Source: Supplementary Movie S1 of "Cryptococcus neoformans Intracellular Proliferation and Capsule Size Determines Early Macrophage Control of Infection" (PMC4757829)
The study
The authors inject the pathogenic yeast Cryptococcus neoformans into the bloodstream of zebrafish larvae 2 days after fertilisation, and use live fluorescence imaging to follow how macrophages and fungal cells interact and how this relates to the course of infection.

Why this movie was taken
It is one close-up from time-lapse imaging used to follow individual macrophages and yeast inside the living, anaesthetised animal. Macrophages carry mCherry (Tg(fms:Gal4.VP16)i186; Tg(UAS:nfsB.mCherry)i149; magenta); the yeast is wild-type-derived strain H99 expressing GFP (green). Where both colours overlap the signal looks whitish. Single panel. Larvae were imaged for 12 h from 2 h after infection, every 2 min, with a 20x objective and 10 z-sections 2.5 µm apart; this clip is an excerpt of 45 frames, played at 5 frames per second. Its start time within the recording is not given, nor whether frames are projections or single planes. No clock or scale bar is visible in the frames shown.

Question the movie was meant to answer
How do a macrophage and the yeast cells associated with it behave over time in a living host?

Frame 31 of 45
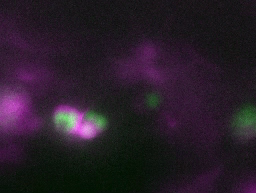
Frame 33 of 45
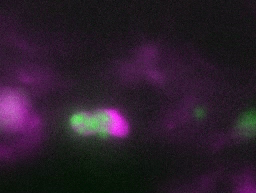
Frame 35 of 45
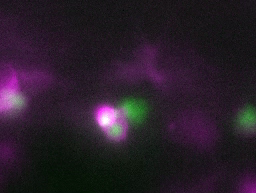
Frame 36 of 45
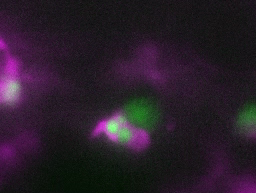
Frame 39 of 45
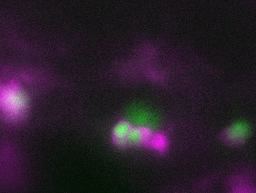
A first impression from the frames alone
The yeast triplet keeps its triangle and orientation while the macrophage body changes sides around it. Seen: three yeast form a small triangle at the end of the neck in 32. A closely similar triangle, pointing the same way, can be picked out in 33 and 34. Meanwhile the macrophage's bulk goes from one side of them, to a bright lobe on the opposite side, to a compact body below them. Inference: if the assembly had simply rolled, the triangle should have turned with it. Its fixed orientation suggests that the cytoplasm moved relative to a clump that only translated, and that the yeast uncovered in 34 are the same three as in the pocket. This strengthens cell flow or crawling past a passive load over rotation, which my notes left open.

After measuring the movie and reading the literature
Three yeast keep orientation as macrophage changes sides
In one filmed macrophage, three clustered yeast show the same triangle orientation in two frames about four minutes apart while the host cell's bulk moves to another side, but the trio turned by about 60 degrees just before, the frame between is ambiguous, and a flip in depth would look the same.

The test that would settle this, tracking in depth at short intervals, cannot be run: there is one 2D view every 2 min, one trio, one cell and no second movie.

The authors use this macrophage as their example of live expulsion of yeast; Fig 4a prints frames 32 and 34 as 44 and 48 min, mirrored.

The core observation is real for those two frames. The three outer yeast form nearly the same triangle (rotation 0 degrees, mismatch 0.61 px after translation), with an uncertainty of about 3-6 degrees, and the faintest yeast keeps its corner. The macrophage's mCherry lies left of them in 32 and below them in 34, with a bright lobe on the right in 33. Frame 33 itself is weak support: only five bodies are resolved, and one corner of the reader's triangle is where an inner yeast is expected.

Orientation is unchanged in only 1 of 4 measured steps. In the step just before, the trio turned about 64 degrees. Fixed orientation is therefore not a lasting property of the clump, and one match between samples does not show that it stayed still.

Did clump and cell move separately? In 2 of 4 steps the trio's turn and the turn of the line joining inner and outer yeast differ by 70 degrees or more; in the other 2 they differ by 10-12 degrees and could be turning together. A rigid roll in the image plane does not fit 32-34. I also tested a rigid turn in 3D. With yeast matched by position and brightness it fails (residual 7.2 against 2.9 at the 99th percentile of simulated rigid turns), and the four matchings that best keep brightness all fail. But 7 of 36 matchings pass, one of them fifth best by brightness, so this test favours separate motion without proving it.

A half-turn in depth of the outer trio fits as well as no turn (0.73 against 0.61 px), and the inner trio is mirrored between 33 and 34, as turning out of plane would do.

Seen: two matching triangles and a macrophage that changed side. Favoured but inferred: a loosely held clump that re-orients separately from the cell. Untested: flow, crawling or any mechanism. The printed figure already shows both frames; the sections read do not discuss orientation, and the nearest papers opened describe expulsion or transfer. The finding is a small one about one cell.

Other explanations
Overlapping probabilities.
1. Rigid in-plane roll of the whole assembly in 32-34, below 5%. For: inner-outer line turns 70 deg. Against: trio 0 deg, inner bright pair only 26 to 17 deg, spacing 40 to 21.5 px.
2. Rigid 3D turn of the whole assembly, about 15%. For: 7 of 36 labellings fit; the inner trio is mirrored. Against: the four brightness-best labellings fail.
3. Depth flip of the outer trio alone, about 20%. For: 0.73 px fit; the outer group is strongly out of focus in 35. Against: it must stop near a half-turn.
4. Chance return of a near-equilateral triangle between samples, about 15%. For: 64-deg turn one step earlier, post-hoc choice. Against: 0.61 px and P = 0.002.
5. Different yeast in 34, about 20%; one vertex in 33 may well be an inner yeast. Against: rank order of outer brightness is kept in 32 and 34.
6. Stage or display artefact, below 3%.

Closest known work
Nearest opened: PMC4757829 (source; passages, one section, Figs 4 and 5). Same cell and frames, reported as expulsion. Left as new: only the measured orientation of the trio against the cell body, in one cell.
PMC2920849 (passages opened): expulsion by phagosome emptying in cultured macrophages; no clump orientation in those passages.
PMC1988836 (passages opened): extrusion and cell-to-cell transfer in cultured macrophages; no clump tracking in those passages.
PMC9302974 (passages opened): vomocytosis and transfer between macrophages linked to phagosome pH; no clump motion in those passages.
PMC1524958 (abstract opening only): motion and twisting of ingested magnetic particles; cargo turning in macrophages is a known topic, though not with expelled yeast.

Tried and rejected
Rigid in-plane roll for 32-34: rejected. Rigid 3D turn: rejected for the four brightness-best labellings, not for all 36. Frame 33 as independent support: rejected. Fixed orientation as a stable property: fails in 31-32. Excluding a depth flip of the trio by 2D shape: failed. Drift, duplication or display scaling as cause: rejected. Searches for expelled clumps carried by macrophages or for cargo rotation: no direct match. My first report said a rigid in-plane roll was ruled out without giving the two steps that fit turning together; they are now stated.

